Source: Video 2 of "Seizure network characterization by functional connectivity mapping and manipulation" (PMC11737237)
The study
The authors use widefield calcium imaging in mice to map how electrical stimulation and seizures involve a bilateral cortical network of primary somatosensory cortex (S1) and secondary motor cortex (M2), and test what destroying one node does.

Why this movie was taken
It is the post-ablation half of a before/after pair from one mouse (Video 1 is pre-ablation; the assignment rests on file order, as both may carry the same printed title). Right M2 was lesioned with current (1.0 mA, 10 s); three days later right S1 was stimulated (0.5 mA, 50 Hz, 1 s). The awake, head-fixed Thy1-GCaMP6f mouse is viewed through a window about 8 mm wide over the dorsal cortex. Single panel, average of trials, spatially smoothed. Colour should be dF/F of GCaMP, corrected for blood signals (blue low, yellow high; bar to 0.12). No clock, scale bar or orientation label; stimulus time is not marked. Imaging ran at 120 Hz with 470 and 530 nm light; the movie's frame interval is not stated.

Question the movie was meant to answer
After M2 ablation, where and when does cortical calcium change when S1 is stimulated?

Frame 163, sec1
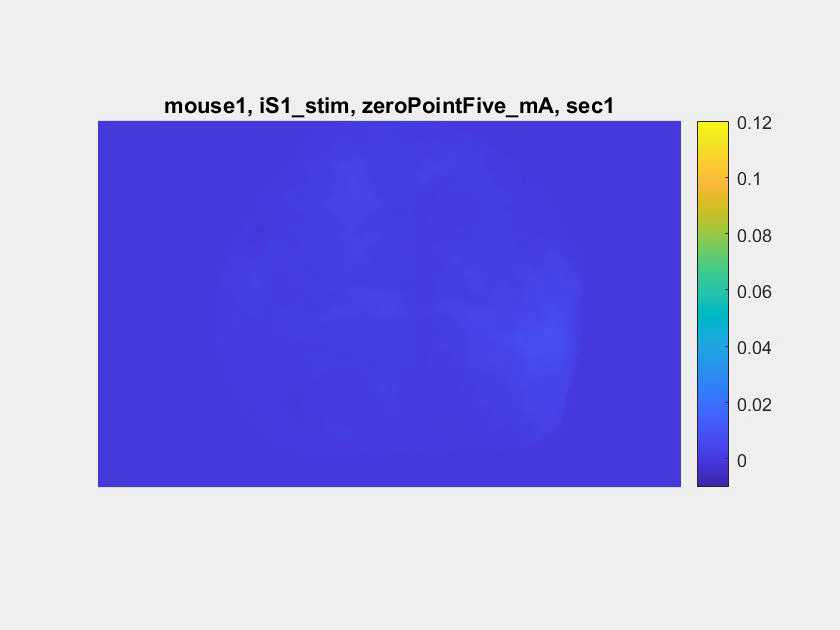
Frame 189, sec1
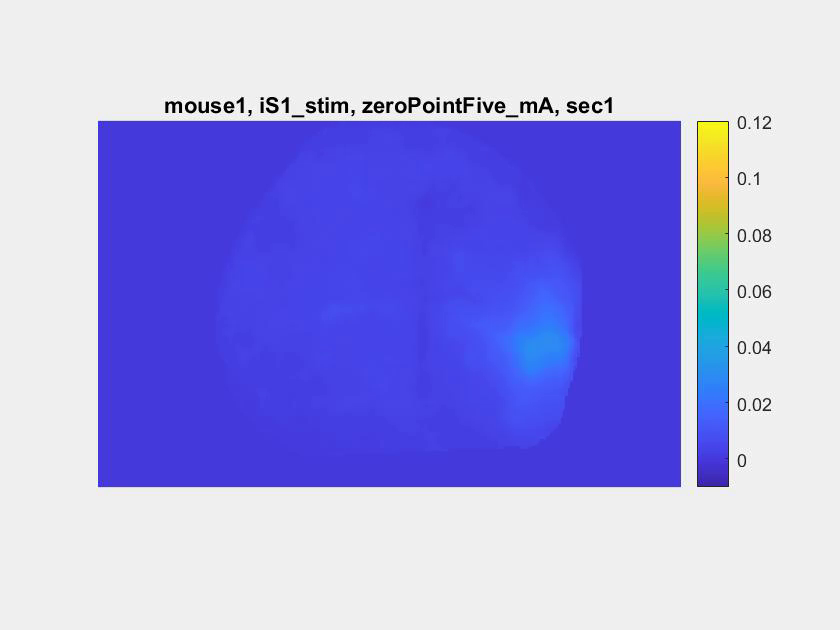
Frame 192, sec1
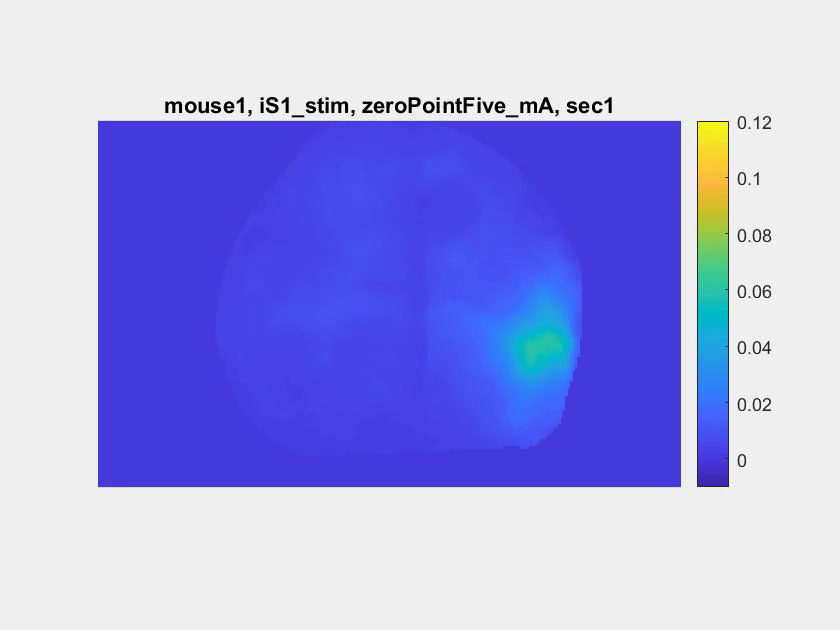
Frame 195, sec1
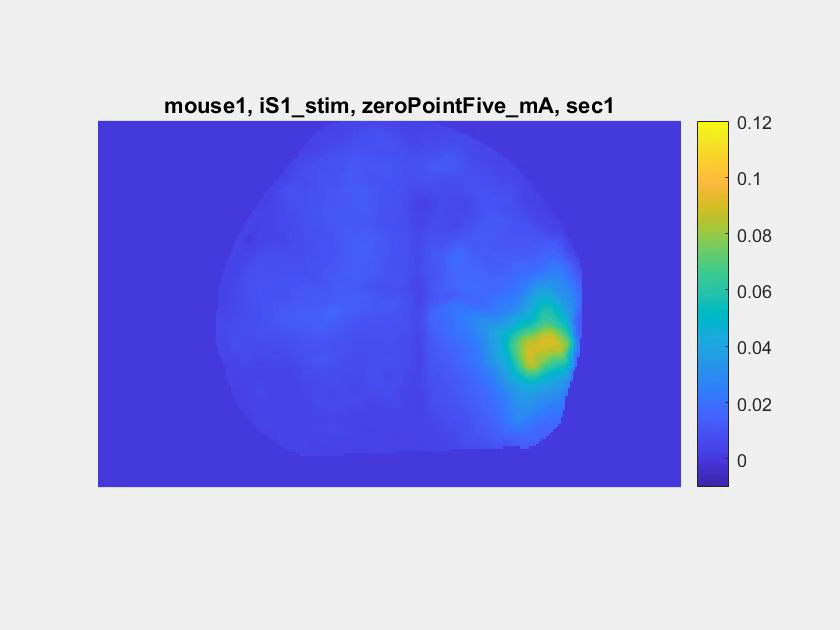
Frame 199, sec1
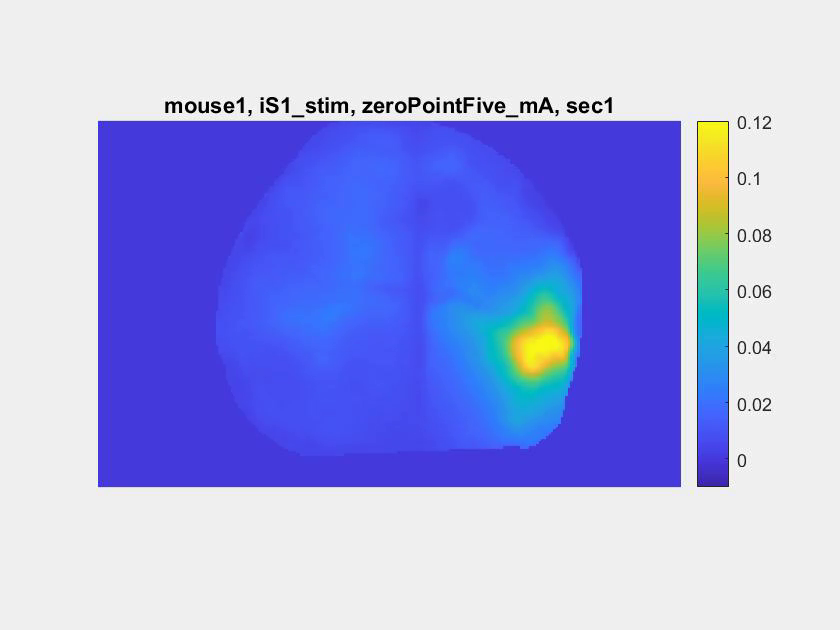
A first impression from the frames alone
The whole evoked network seems to appear in miniature before the steep onset. Seen: dozens of frames before the jump, the lateral focus ramps to about 0.007-0.01. Faint patches of about 0.002 appear by frames 163-180 in the opposite mid-level band, opposite anteromedial cortex and the spot ahead of the lesion, which all respond later. Focus and remote sites stand at very roughly the same fraction (under a tenth) of their later peaks. The notes read the ramp as recovering ongoing activity, but that need not reproduce the evoked map. Inference: symmetric temporal filtering or trial-alignment jitter may have leaked the response backward. A regularly timed trial could instead allow a real preparatory state in the S1-M2 network. Either reading affects any latency measured from this movie. The notes report a similar early rise at the focus before ablation, so it is not a lesion effect.

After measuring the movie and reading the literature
A weak brain-wide drift precedes the stimulus response
Before the mouse cortex responds to electrical stimulation, the averaged movie shows a slow, weak rise strongest at the stimulated spot; its pattern partly resembles the later response, but equally similar patterns come and go earlier in the same movie away from that spot, so ordinary background drift is the likeliest cause, with a few mistimed trials not ruled out.

The tests that would settle the cause, unaveraged trials with stimulus timestamps and sham trials, cannot be run here. What follows rests on one mouse and two averaged movies.

The faint ramp is real. After conversion of colour to dF/F, the stimulated right S1 reaches 0.0083 at frames 163-180, and the named remote sites reach 0.001-0.003. The map correlates with the later evoked map at 0.92 overall and 0.65 in the opposite hemisphere.

At remote sites this likeness is not special. Of 28 pairs of earlier windows, 21 differ by a map matching the opposite-hemisphere evoked map at 0.6 or more, either sign; the ramp's own change scores 0.52. Remote levels were several times higher in frames 1-60, partly in vessel-shaped patterns. Just before the ramp, activity swings down with the same network shape (r -0.73 ipsilateral, -0.70 opposite), a comparison that does not depend on the baseline.

Some measurements go the other way. No earlier pair (0 of 28) matches the ipsilateral evoked map at 0.8, whereas the change from trough to ramp reaches 0.95. The pre/evoked ratio is nearly flat over distance. Modelling the ramp as early copies of each site's response gives similar weights, 0.112-0.119, at 6 of 8 sites, though with disagreeing lead times. A minority of mistimed trials therefore stays possible, about 20%, although the sharp onset shows most trials aligned.

The pre-ablation movie (1 of 1 opened) has a focus bump that falls before onset, with almost nothing at right M2, a strong later responder. That argues against a leak built into shared processing. So does the filter simulation, which gives a lead of a quarter second or less apart from faint ringing. The equal fractions seen by the first reader partly reflect clipping: the focus really peaks near 19%. Preparation is unlikely, with 10-20 s between trials and no cue described.

The likeliest cause, inferred at about 58%, is slow ongoing and vascular fluctuation. Both movies average to almost zero over frames 105-164, implying a baseline that ends about 0.33 s before visible onset, although the Methods say immediately preceding. Drift pinned to zero there seems to grow toward the response, and a low-threshold latency read from this movie would be biased.

The passages read do not discuss this. Fig. 6c starts just before onset, but Fig. 2b plots a similar pre-stimulus bump in all four nodes. Bilateral pre-stimulus activity adding to evoked responses is established (PMC6510533); little is left as new.

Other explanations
1. Mistimed trials in a minority (alignment jitter), about 20%, raised after a check. For: fitting the frames 125-to-onset rise with early copies of each site's own response gives total weights of 0.112-0.119 at 6 of 8 sites (fit R2 0.73-0.91). Against: the other 2 sites give 0.026 and 0.064; fitted lead times disagree between sites (5-60 frames); the fit is flexible; it does not produce the preceding downswing; weights in Video 1 scatter from 0.007 to 0.29. The sharp onset, within about 3 frames, means most trials are aligned.

2. Prior-train after-effect, about 8%. Post-microstimulation depression can last tens of seconds and trials are 10-20 s apart. It does not explain Video 1's fall before onset. Not tested.

3. Backward filter leak, about 5%. The one slow filter described is a 2-Hz low-pass on the 530-nm reference, direction unstated. Simulated zero-phase Butterworth versions lead a step by 0.1-0.25 s, apart from 2%-level ringing at 0.55 s for order 8, and do not lead a blood-like response. The real filter could differ.

4. Preparatory state, about 5%. For: some rise before stimulation in both movies and in Fig. 2b. Against: 10-20 s between trials, no cue described, decline before onset in Video 1 and Fig. 2b.

Remaining about 4%: other.

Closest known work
Nearest: PMC6510533 (opened), widefield imaging in awake mice; strong, largely bilateral ongoing activity before the stimulus adds linearly to evoked responses. Same: bilateral pre-stimulus activity under evoked maps. Differs: visual stimuli, no microstimulation or lesion. Nothing of general interest is left as new; only the caveat about this movie's baseline.
PMC4922613 (opened): large global 530-nm fluctuations in awake mouse cortex, linked to pupil; haemodynamic only.
PMC11002944 (opened): microstimulation in Thy1-GCaMP6s mice leaves focal calcium depression for tens of seconds; 10-s trains, visual cortex.
PMC3391960 (opened): filter effects on onset latency; simulated EEG-type data.
PMC11737237 Fig. 2b: similar pre-stimulus drift, plotted without comment.

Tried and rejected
- Phase-randomised null: significant, but earlier windows of the same clip match as well at remote sites.
- Dip at 95-118 as independent evidence: not accepted from its level alone, because a baseline over 105-164 forces a rise to be preceded by negativity; replaced by the baseline-independent change from 70-85.
- Removing spontaneous patterns of frames 1-120: opposite-hemisphere match falls from 0.52 to 0.31 (three components) and -0.01 (five), but the all-pixel match stays at 0.79, which goes against my reading for the focus.
- Zero-phase filter simulation: lead too short.
- Baseline at 121-180 or 127-186: rejected, rms 0.00115 and 0.0015.
- Slower focus rise after ablation as proof of jitter: dropped, because the Fig. 6c ROI cannot be matched.

